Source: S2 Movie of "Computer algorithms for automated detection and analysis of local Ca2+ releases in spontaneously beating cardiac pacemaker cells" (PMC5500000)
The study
The authors image calcium with a high-speed camera in single living sinoatrial node (pacemaker) cells isolated from rabbit or guinea pig hearts, and develop software to handle cell movement and to analyse local calcium signals.

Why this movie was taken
It is an example of an original recording, before the movement-correction software is applied. One isolated, spontaneously beating cell (species not stated for this movie) is loaded with the calcium indicator fluo-4 (greyscale, brighter when calcium is higher); no drug treatment is mentioned. Widefield fluorescence, x63 oil lens, Hamamatsu CCD camera, 35 °C. Single panel; the text line above the image, including the frame number, is from the analysis program, and its event counters read 0 in the first and last frames. Frames 0 to 59, 100 frames per second (10 ms apart), 600 ms in total. No scale bar; the original camera pixel is about 0.25 µm, but the display scale is uncertain.

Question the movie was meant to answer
How does the calcium signal vary across the cell and over time, and does the cell change shape or position during the recording?

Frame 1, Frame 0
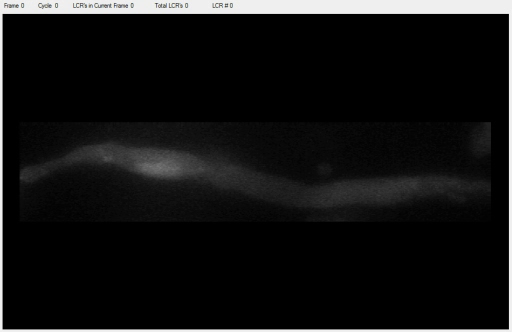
This is a single pacemaker cell from the sinoatrial node, long, slender and gently bent, which beats without any outside stimulus. In such cells, known from other work, the sarcoplasmic reticulum is refilled by the SERCA pump and, late in diastole, leaks calcium through ryanodine receptors as local calcium releases (LCRs). Sodium-calcium exchange extrudes that calcium and carries inward current, which helps depolarise the membrane to threshold. L-type channels then open and trigger release throughout the cell, and the resulting transient activates the myofilaments, so each beat can also move the cell. The movie tests how fluo-4 calcium varies in space and time, and how far contraction displaces the sites being measured.

The cell is probably between beats now, because fluo-4 is dim along most of its length, though a single frame cannot separate diastole from the tail of a transient. The brighter oval in the thicker part is probably the nucleus and its surroundings, where dye often gathers and the cell is deeper, so its brightness need not mean higher calcium. A small bright spot between it and the nearer tapering end could be an LCR or a fixed, dye-rich organelle; only its persistence will tell.

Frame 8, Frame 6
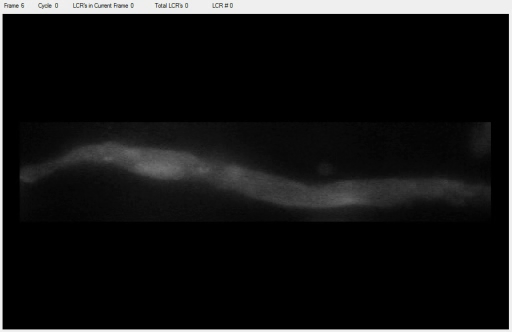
The cell is in late diastole and is probably passing into the next beat, because LCRs appear first and fluo-4 then rises along most of its length. Within 10 ms a focal release starts at the cell's edge, at the bend beyond the nucleus. Over the next 20–40 ms it lengthens along that edge and its brightest part shifts toward the far end, while its origin fades. Such travel suggests that calcium from one ryanodine receptor cluster recruits its neighbours, rather than simply diffusing. Around 30 ms weaker releases appear in mid-cell and near the far end, then one closer to the nucleus.

By 60 ms the cytoplasm between these sites has brightened too, as expected if sodium-calcium exchange has helped bring the membrane to threshold and L-type channels are now triggering release; voltage is not recorded, so merging LCRs could contribute. The small spot noted earlier persists, favouring a fixed, dye-rich structure. No clear shortening is visible yet.

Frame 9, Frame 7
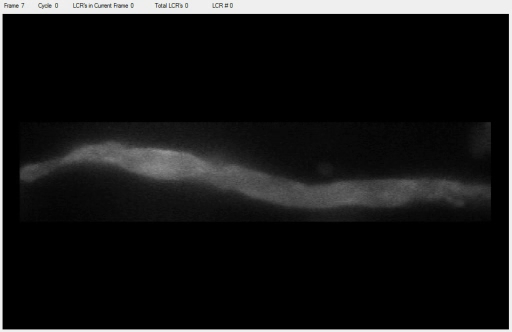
The cell has now fired: within 10 ms fluo-4 rises along its whole length, including both tapering ends, and the edge release beyond the bend no longer stands out from its surroundings. This near-synchrony argues against the merging LCRs I left open, because calcium waves in heart cells typically travel only about 1 µm in 10 ms. An action potential reaches the whole membrane almost at once, so L-type calcium entry is probably triggering ryanodine receptors everywhere together.

The cytoplasm beside the presumed nucleus, especially along the opposite cell edge, gains more signal than the oval itself, whose outline blurs. That fits a nucleus that lags because it lies away from the main release sites and fills mostly by diffusion, though out-of-focus cytoplasm also contributes to its brightness.

Most of the outline is still, but both edges of the nearer tapering end shift the same way by about a tenth of its width. Brightening would not move both edges together, so the first myofilament pull may already have reached this end.

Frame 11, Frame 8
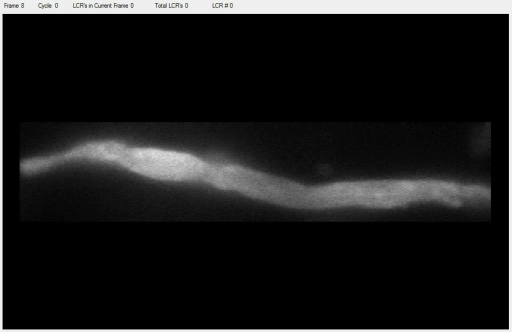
The action-potential-triggered release is still on its steep upstroke: fluo-4 rises strongly along the whole cell within another 10 ms. L-type entry and ryanodine receptor release therefore still outpace SERCA and sodium-calcium exchange.

The thick segment gains most and now looks almost uniform, with the presumed nucleus no longer distinct. Cytoplasm above and below it probably supplies much of this signal in widefield, so the loss of contrast does not show that nuclear calcium has caught up. The segment's greater depth and dye content could also exaggerate its gain relative to the thinner bend. Faint patchiness beyond the bend may reflect uneven release or dye distribution.

Contraction is now clear. The nearer tapering end swings sideways by about a third of its width, and its lower edge retreats, whereas brightening alone would make it spread outward. The thick segment and far end hardly move, so early displacement is local: a fixed measuring site near that end would already sample different cytoplasm.

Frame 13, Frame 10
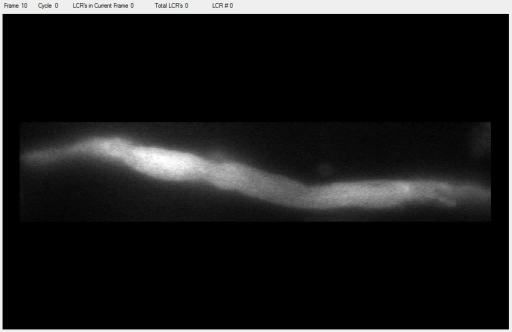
The cell is now contracting while its calcium transient approaches a peak. The nearer tapering end moves farther sideways and slightly inward, and landmarks near the far end, including the small lobe on its edge, shift toward the middle. Inward movement from both sides points to shortening by calcium-activated myofilaments, rather than drift of the whole cell.

Fluo-4 still rises in the thick segment and, more modestly, in the body beyond the bend, so release there probably still exceeds removal. The thick segment's interior is now brightest, as expected if calcium is diffusing into the nucleus after the cytoplasmic rise, although thickening during contraction could add to this.

Both tapering ends dim and lose sharpness within 20 ms. They are probably lifting or twisting out of focus; faster local removal is possible but would not by itself blur them. A fixed measuring site there could therefore report a false calcium fall.

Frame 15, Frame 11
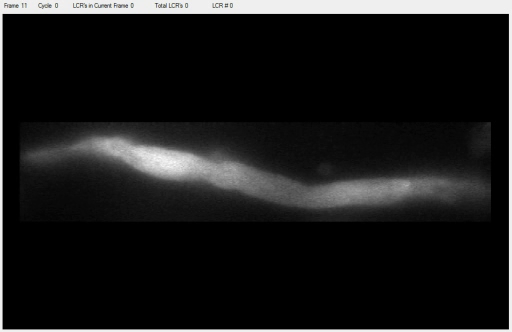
The contraction now mainly swings and lifts the far end rather than drawing it farther inward. Within 10 ms, the body beyond the bend tilts sideways, while the bright landmark before the far taper rises with it but barely shifts along the cell's axis. Beyond that landmark, the small lobe and cell edges blur almost beyond recognition. The cell is probably anchored unevenly, so shortening in a bent cell pivots its freer end out of the focal plane. That supports the earlier explanation for dimming at the ends, and a fixed calcium measurement there would now be unreliable.

Fluo-4 no longer clearly rises in the thick segment and appears slightly dimmer there and beyond the bend. The transient has probably reached its peak, with ryanodine receptor release waning and SERCA and sodium-calcium exchange catching up. One frame of modest dimming during movement cannot establish decay, however. Mechanical displacement is continuing while the calcium signal levels off, consistent with myofilament force lagging calcium.

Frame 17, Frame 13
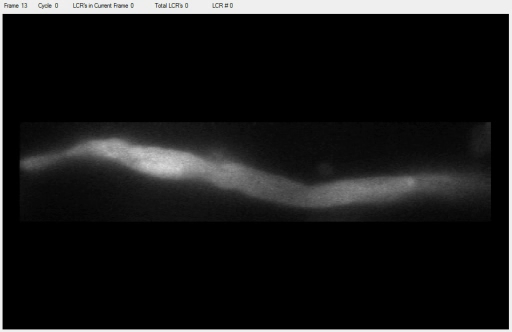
The cell has now passed the peak of its calcium transient. Fluo-4 falls progressively over 20 ms in the thick segment and in the body beyond the bend. Both keep fairly sharp edges, so defocus is an unlikely sole cause. This supports the decay left uncertain earlier: SERCA and sodium-calcium exchange are probably now removing calcium faster than ryanodine receptors release it.

The presumed nucleus re-emerges as a bright oval because the cytoplasm beside it, especially along the upper edge, dims first. That fits nuclear calcium leaving slowly by diffusion, though greater depth and dye content could also maintain its brightness.

The nearer tapering end swings back toward its starting side, and the landmark before the far taper shifts outward, mostly in the last 10 ms. Relaxation may be starting, although elastic recoil or twisting could contribute. The nearer tip sharpens and brightens while most of the cell dims, so refocusing, not a new release, is the likelier cause. The far taper remains blurred.

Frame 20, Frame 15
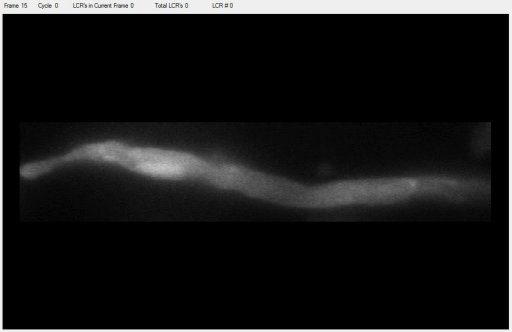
The cell is clearing calcium while it relaxes mechanically. Over 20 ms, fluo-4 keeps falling in the thick segment and in the body beyond the bend, so SERCA and sodium-calcium exchange probably still outpace any remaining ryanodine receptor release. The presumed nucleus dims by only about 7%, against about 20% in the cytoplasm along the opposite edge, so its outline sharpens further. Extra dye or depth alone would scale both signals alike, so this unequal fall favours slow diffusion of calcium out of the nucleus, although light from out-of-focus cytoplasm blurs the comparison.

The nearer tapering end swings farther toward its starting side, and the far taper regains detail, with its small lobe faintly visible again. Motion reversing at both ends makes relaxation more convincing than in the last interval, though elastic recoil probably helps restore the shape. The nearer tip stays sharp and relatively bright, and the far taper becomes clearer while the rest of the cell dims. This supports defocus, rather than rapid local calcium removal, as the main cause of their earlier dimming. No new focal release is evident.

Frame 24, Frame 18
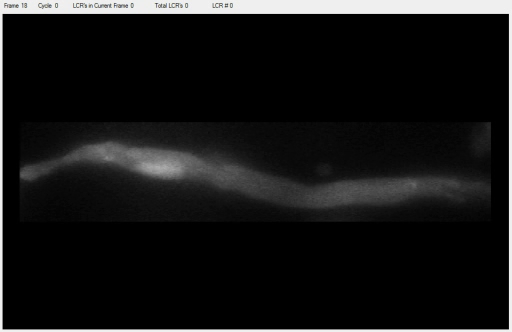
The cell is still in the decay phase of its transient, with SERCA and sodium-calcium exchange probably still lowering calcium throughout the cytoplasm. Over 30 ms fluo-4 falls steadily in the thick segment, the bend and the body beyond it, with no obvious travelling front, as expected if removal sites are spread along the cell. The presumed nucleus gains contrast because it keeps about half of its rise while the surrounding cytoplasm keeps only about a quarter. Slower nuclear clearance explains that better than fixed dye or depth, and it is known from other heart cells, where nuclear calcium must diffuse out before SERCA can remove it (PMC6466844).

The small spot between the nucleus and the nearer tapering end stands out again as the cytoplasm around it darkens. Its return in the same place supports a fixed, dye-rich structure rather than a new LCR, and no other focal release is evident. Ryanodine receptors are probably still refractory while SERCA refills the store.

Mechanical recovery is slowing: the nearer tip moves only slightly, while the far taper's edges and lobe sharpen, suggesting a continuing return toward focus.

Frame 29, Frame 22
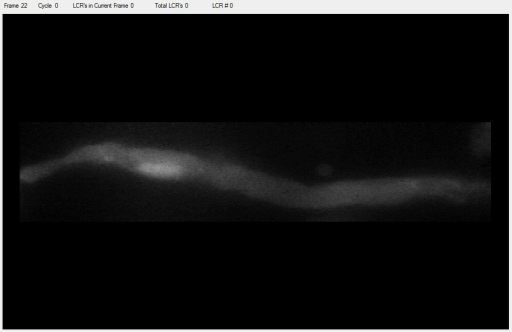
The cell is moving through the later part of its decay, probably still clearing calcium from the whole cytoplasm at once. Over 40 ms fluo-4 falls gradually in the thick segment, the bend and the body beyond it, and no clear new focal release appears. About 150 ms after the upstroke, the membrane has probably repolarised. If so, sodium-calcium exchange is extruding this remaining calcium while carrying inward current that supports early diastolic depolarisation, as SERCA reloads the store. Voltage and store content are not measured here.

The presumed nucleus still holds about 30% of its rise, against 10–15% in the cytoplasm, so its contrast grows further. Extra dye or depth would not change these fractions, so slower nuclear clearance remains the likelier cause. The small fixed spot also stays in place.

Mechanical relaxation is nearly finished. The nearer tip drifts only slightly farther toward its starting side, and the far taper keeps its lobe faintly visible. The landmark before that taper loses contrast, which could reflect falling calcium or a small focus change.

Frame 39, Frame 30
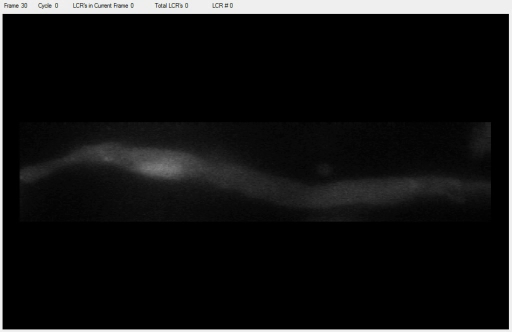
The cell is clearing the tail of its calcium transient and is probably in early diastole. Over most of these 80 ms, fluo-4 falls slowly along the thick segment, the bend and the body beyond it. SERCA and sodium-calcium exchange therefore probably still outpace leak, but the fall is gentler than soon after the peak, as expected when less calcium remains for them to transport.

In the last 10 ms the decay reverses locally: the end of the nuclear segment toward the bend brightens diffusely by several per cent, while the rest of the cell stays nearly level. This could be the first LCR of the new cycle, blurred because it lies above or below the focal plane, and would mean some ryanodine receptor clusters have recovered about 230 ms after the upstroke. One faint frame cannot establish that.

Before this, the presumed nucleus dims clearly and stands out less sharply from nearby cytoplasm. Its calcium is thus probably falling too, consistent with delayed nuclear clearance, though its remaining brightness still fits extra dye or depth.

The outline and the small fixed spot hardly move, so the myofilaments are largely relaxed. The nearer tip's dimming now more likely reflects falling calcium than displacement.

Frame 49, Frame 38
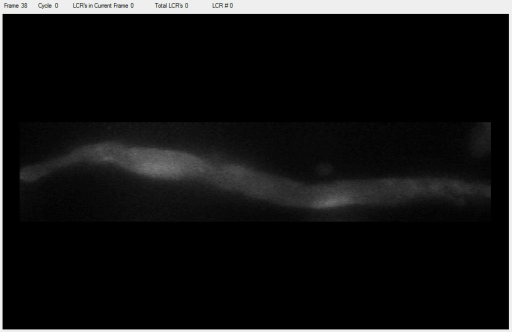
The cell has entered late diastole, with ryanodine receptor clusters releasing calcium clearly again about 240 ms after the previous upstroke. The first sharp LCR appears 10 ms into the interval, in the neck just beyond the nuclear segment, and enlarges over the next 10 ms. Between 30 and 50 ms smaller releases appear along the cell edge opposite the presumed nucleus. At 40 ms another stands between the neck and the bend, where a release occurred before the first beat; it spreads and fades as one begins on the edge just beyond the bend. That edge release grows over 30 ms, its brightest part moving back toward the bend. A weaker focus reappears near the far taper at the end.

The mid-cell, bend-edge and far sites therefore all fire in both cycles, but not in the same order, and the edge release travelled toward the far end last time. Fixed excitable clusters with variable starting times would produce this, with neighbour-to-neighbour recruitment carrying the travel.

SERCA has probably refilled the store enough for clusters to recover. Fluo-4 also rises between sites and beside the presumed nucleus, reducing its contrast. Merging LCRs could explain this, perhaps with early L-type entry as sodium-calcium exchange pushes voltage toward threshold. The outline is nearly still, so the new bright sites are not motion artefacts.

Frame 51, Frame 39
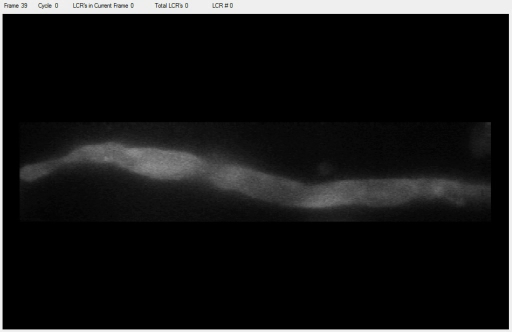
The cell has fired its second beat: within 10 ms fluo-4 jumps along its whole length, from the nearer tip through the bend to the far taper. As before, this is too nearly simultaneous for a calcium wave, so an action potential is probably opening L-type channels and triggering ryanodine receptors everywhere. The upstrokes are about 320 ms apart, or roughly 190 beats per minute, although two beats cannot show how regular the rhythm is. In both cycles LCRs precede firing by tens of milliseconds, as expected if they help sodium-calcium exchange bring the membrane to threshold, but timing alone does not prove cause.

Cytoplasm around the presumed nucleus gains more than the oval, again consistent with nuclear lag. The edge release at the bend and a focus near the far taper still stand out against the rising background, so LCRs under way are overlapping the triggered release. The neck beyond the nuclear segment gains only about 18%, against about 44% at the first upstroke. Focus and thickness there have not visibly changed, so its clusters, which released early in this diastole, are probably partly refractory or their store is not fully refilled. The outline has hardly moved, so contraction still lags calcium.

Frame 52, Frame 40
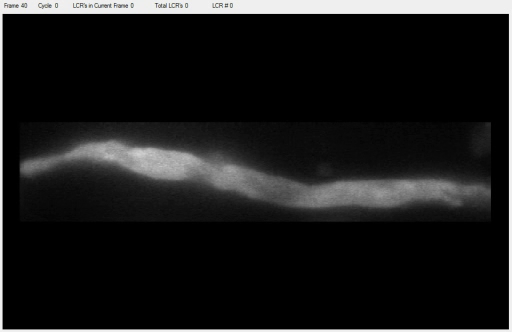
The second action-potential-triggered release is still climbing steeply: fluo-4 rises strongly along the whole cell within another 10 ms, so ryanodine receptor release and L-type entry still outpace removal. The bright edge release at the bend is now lost in the general rise, as expected once the whole-cell trigger recruits clusters that had not fired as LCRs.

The thick segment is brightest and the presumed nucleus no longer stands out within it. The stretch just before the bend looks dimmer, but it reaches nearly three times its own resting brightness, as the body beyond the bend does, so it is probably just thinner or less focused. The neck beyond the nuclear segment is different: it stands at about 2.3 times rest, below the 2.8 times it reached at this phase of the first beat. That still fits clusters left partly refractory, or a store left partly empty, by their early LCR.

Contraction has probably begun again. The nearer tapering end swings sideways and its lower edge retreats despite the brightening, while the thick segment barely moves. The same end moved first, about one frame after the upstroke, in the first beat, so this displacement appears to repeat with the beat rather than being random drift.

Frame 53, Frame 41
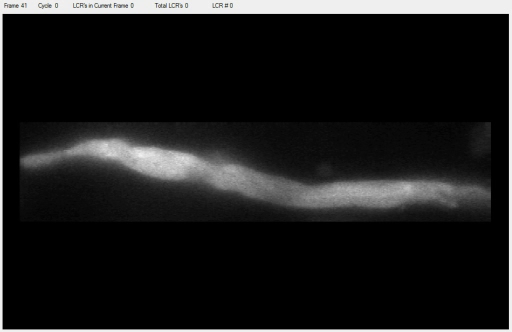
The cell is shortening while its second calcium transient climbs to its peak over most of its length. In this 10 ms, fluo-4 rises by about a fifth in the body beyond the bend and just before the bend, by about 15% at the bend and in the neck, and by about a tenth in the nuclear segment. Release therefore probably still exceeds removal everywhere, though the smaller steps show the two approaching balance. The presumed nucleus gains proportionally less than the cytoplasm along the opposite edge, which fits calcium still diffusing into it. Thickening during contraction could add some signal.

The nearer tapering end swings farther sideways, carrying the shoulder with it, and the far lobe and its neighbouring landmark shift slightly toward the middle. Inward movement at the far end, as in the first beat, supports myofilament shortening rather than drift. The nearer tip dims and softens while the adjacent shoulder brightens, so it is probably leaving focus again. A fixed measuring site there would mistake this movement for early calcium decay.

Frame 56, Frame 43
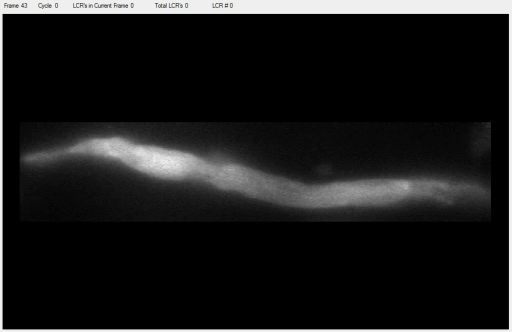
The second beat is near its calcium peak while contraction continues, so mechanical displacement again outlasts the calcium rise. Fluo-4 is roughly level in the nuclear segment but dims modestly through the bend and the body beyond it. SERCA and sodium-calcium exchange are probably beginning to outpace ryanodine receptor release there, although tilting could contribute. The interior of the nuclear segment becomes brightest as its edges stop gaining. Delayed calcium entry into the nucleus would explain this, as would cell depth.

The landmark before the far taper first shifts slightly toward the middle, then the body beyond the bend tilts sideways and carries the landmark and lobe with it. This inward pull followed by a swing, ending about 40 ms after the upstroke, closely repeats the first beat, as expected for an unevenly anchored cell pulled by its own myofilaments. Both tapering ends dim, and the far one loses its edges, so defocus remains likelier than rapid local calcium removal.

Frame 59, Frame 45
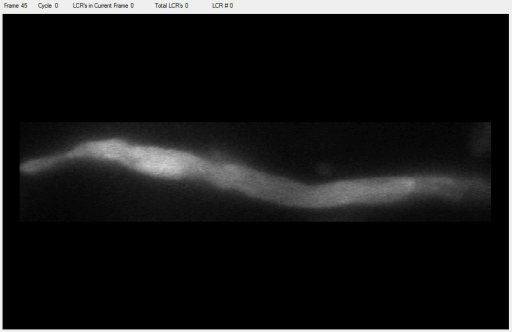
The cell has passed its second calcium peak and is starting to relax mechanically. Over 20 ms fluo-4 falls through the nuclear segment, the bend and the body beyond it, so the modest dimming suspected earlier is now a general decay. SERCA and sodium-calcium exchange are probably outpacing ryanodine receptor release throughout the cytoplasm. The lower part of the nuclear segment stays brightest while the cytoplasm along its upper edge dims, consistent with slow nuclear clearance or extra dye and depth.

The nearer tapering end swings steadily back and extends outward, and the landmark before the far taper also moves outward. Opposite ends moving apart suggest re-lengthening as myofilament force wanes, probably aided by elastic recoil. The nearer tip sharpens and brightens against the general decay, which again points to refocusing, while the far lobe is lost in blur. The same pattern appeared about 60 ms after the first upstroke, so displacement is tied to the phase of the beat.

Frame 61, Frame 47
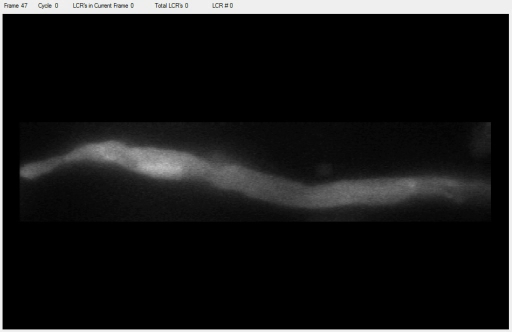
The cell is clearing calcium and re-lengthening together, now in the second beat. Over 20 ms fluo-4 falls steadily in the nuclear segment, the bend and the body beyond it. No travelling front or new focal release appears, so SERCA and sodium-calcium exchange probably outpace ryanodine receptor release all along the cell, while most release clusters are probably still refractory.

The presumed nucleus stands out more clearly as a bright oval because the cytoplasm along its upper edge dims faster, by about 20% against 7%. The same unequal fall occurred at this phase of the first beat, so it is a repeatable feature of the cycle and again favours slow nuclear clearance over extra dye or depth alone.

The nearer tapering end swings farther toward its starting side, and the far lobe and its neighbouring landmark sharpen while the rest of the cell dims. Falling myofilament force and elastic recoil are probably bringing both ends back toward focus, as they did about 80 ms after the first upstroke.

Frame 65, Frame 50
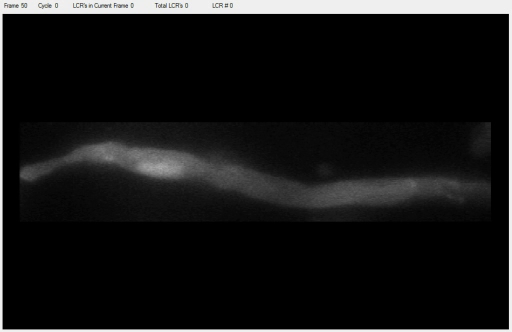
The cell is still in the decay phase of its second transient, with SERCA and sodium-calcium exchange probably lowering calcium along the whole cytoplasm. Over 30 ms fluo-4 falls steadily in the nuclear segment, the bend and the body beyond it, without a travelling front or new focal release. Release clusters are therefore probably still recovering while the store refills, although widefield blur could hide small events.

The presumed nucleus is now a well-defined oval that keeps about half of its rise, against about 30% in the cytoplasm, nearly the same difference as at this phase of the first beat. That again fits slow nuclear clearance better than extra dye or depth alone. The small spot nearer the tapering end re-emerges as its surroundings darken, at the same place and about the same delay after the upstroke (110 ms) as in the first beat. This again favours a fixed, dye-rich structure over an LCR.

Mechanical recovery is slowing. The nearer tip drifts only slightly farther back, while the far lobe moves a little outward and sharpens, as expected if residual myofilament force is fading.

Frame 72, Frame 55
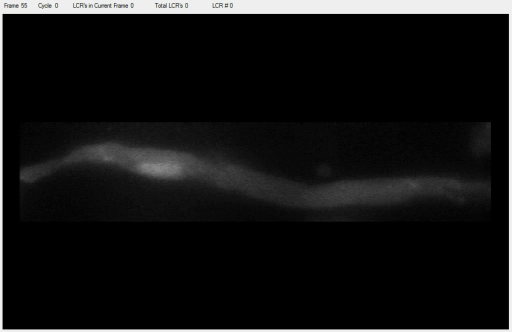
The cell is in the later decay of its second transient, probably still clearing calcium all along its cytoplasm through SERCA and sodium-calcium exchange. Over 50 ms fluo-4 falls gradually in the nuclear segment, the bend and the body beyond it, with no focal release. This quiet period matches the first beat, whose next clear LCR came about 240 ms after the upstroke; the cell is now only 160 ms past its second, so release clusters are probably still recovering while the store refills.

The presumed nucleus dims proportionally less than the cytoplasm beyond it. Fixed excess dye or depth alone should scale both signals similarly, so this favours slower nuclear clearance, though out-of-focus light and different dye behaviour in the nucleus could contribute.

The outline barely changes and the small fixed spot stays in place, so mechanical relaxation is nearly complete. The landmark before the far taper again loses contrast at this phase, but falling calcium and a repeatable focus change remain indistinguishable.

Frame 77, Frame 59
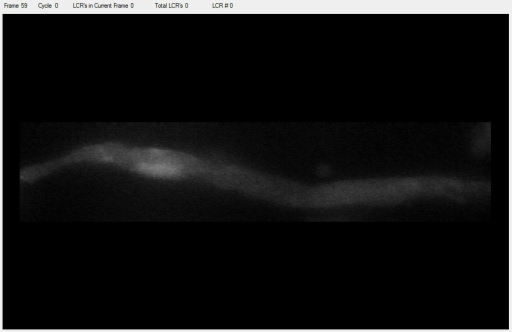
Ryanodine receptor clusters have probably begun to recover, because a single LCR appears while the rest of the cell is still clearing calcium. Fluo-4 fades slightly through the bend and the body beyond it, so SERCA and sodium-calcium exchange still outpace leak there. In the last 10 ms, however, a small focus at the cell edge opposite the presumed nucleus brightens by about a third, without yet clearly spreading into the cytoplasm between them. The outline is nearly still, so motion is an unlikely cause, although one frame cannot show how the release spreads or ends.

This release comes about 200 ms after the second upstroke, earlier than the first clear LCR of the previous cycle (about 240 ms), which lay in the neck. The same edge site did release in that cycle, but only about 280 ms after the upstroke. It is therefore a reused site firing 80 ms earlier, which shows that its clusters can recover within 200 ms and suggests that chance opening helps set when each LCR starts. Whether this LCR helps trigger a third beat is unknown, because the recording ends here.

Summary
This sinoatrial node cell ran through two spontaneous beats, each a cycle of local release, firing, contraction and recovery. LCRs appeared from 10 to 60 ms, before fluo-4 rose along the whole cell at 70 ms. They returned clearly from about 310 ms, after a faint diffuse rise at 300 ms, before the second upstroke at 390 ms. The near-simultaneous rises fit action potentials opening L-type channels and triggering ryanodine receptors; voltage was not recorded. Known from other work, LCRs drive inward sodium-calcium exchange current that helps reach threshold (PMC5612473). Their timing here fits that role but does not prove it.

Fluo-4 peaked about 20–30 ms after each upstroke over most of the cell, and at 30–40 ms in the presumed nucleus, then decayed as SERCA and sodium-calcium exchange probably outpaced release. Myofilament contraction displaced the cell clearly by 10 ms after each upstroke, with a slight shift of the nearer end in the upstroke frame itself; the ends reversed by about 60 ms and were nearly restored by 150–160 ms. Both beats followed this sequence. At 590 ms one new LCR appeared before recording ended.

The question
The movie answers both parts clearly in qualitative terms, but only partly as measurement. Calcium varies locally in diastole (frames 1–6, 30–38 and 59), rises almost everywhere at frames 7 and 39, and decays with the presumed nuclear segment staying brightest (frames 13–30 and 45–55). The cell does change shape and position: its ends swing, shorten inward and defocus at frames 8–11 and 40–43, then largely return by frames 22 and 55, so there is little lasting drift. Fixed measuring sites at the ends would mix motion with calcium. Widefield blur, uneven dye and depth, and only two beats prevent true calcium values or rhythm variability being established.

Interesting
1. The same sites released calcium before both upstrokes, but in a different order. Mid-cell, bend-edge and far-taper sites fired at frames 1–6 and again at frames 34–38; the second cycle instead began in the neck beyond the nuclear segment, and the bend-edge release travelled the opposite way. These could be large or closely coupled ryanodine receptor clusters with variable starting times. Confidence is moderate for reuse and low for order and direction, with two cycles. Longer motion-corrected recordings, followed by ryanodine receptor staining of the same cell, would test this.

2. The neck that released earliest in the second diastole gained less in the second beat, peaking at about 2.7 times rest against 3.2 in the first, while the body beyond the bend reached about 3.5 both times. Early LCRs may leave their clusters partly refractory or their store partly empty when the action potential arrives. Confidence is low to moderate, from one site and two beats. Relating LCR timing to the local transient over many cycles, with store-calcium imaging, would test it.

3. The presumed nucleus cleared more slowly than cytoplasm: about 150–160 ms after each upstroke it held nearly 30% of its rise, against 7–15% elsewhere. Diffusion-limited nuclear calcium could smooth beat-to-beat changes. Confidence is moderate for slower decay and low to moderate for a nuclear cause, because out-of-focus light and dye behaviour could contribute. Confocal imaging with a nuclear stain and a ratiometric, nucleus-targeted indicator would test it.

4. After the second beat, an LCR appeared about 200 ms after the upstroke at the edge opposite the presumed nucleus, a site that had fired at about 280 ms in the previous cycle. Chance opening probably adds variability to recovery. Confidence is low, from one frame. Many cycles with simultaneous voltage and store-calcium recording could separate these.

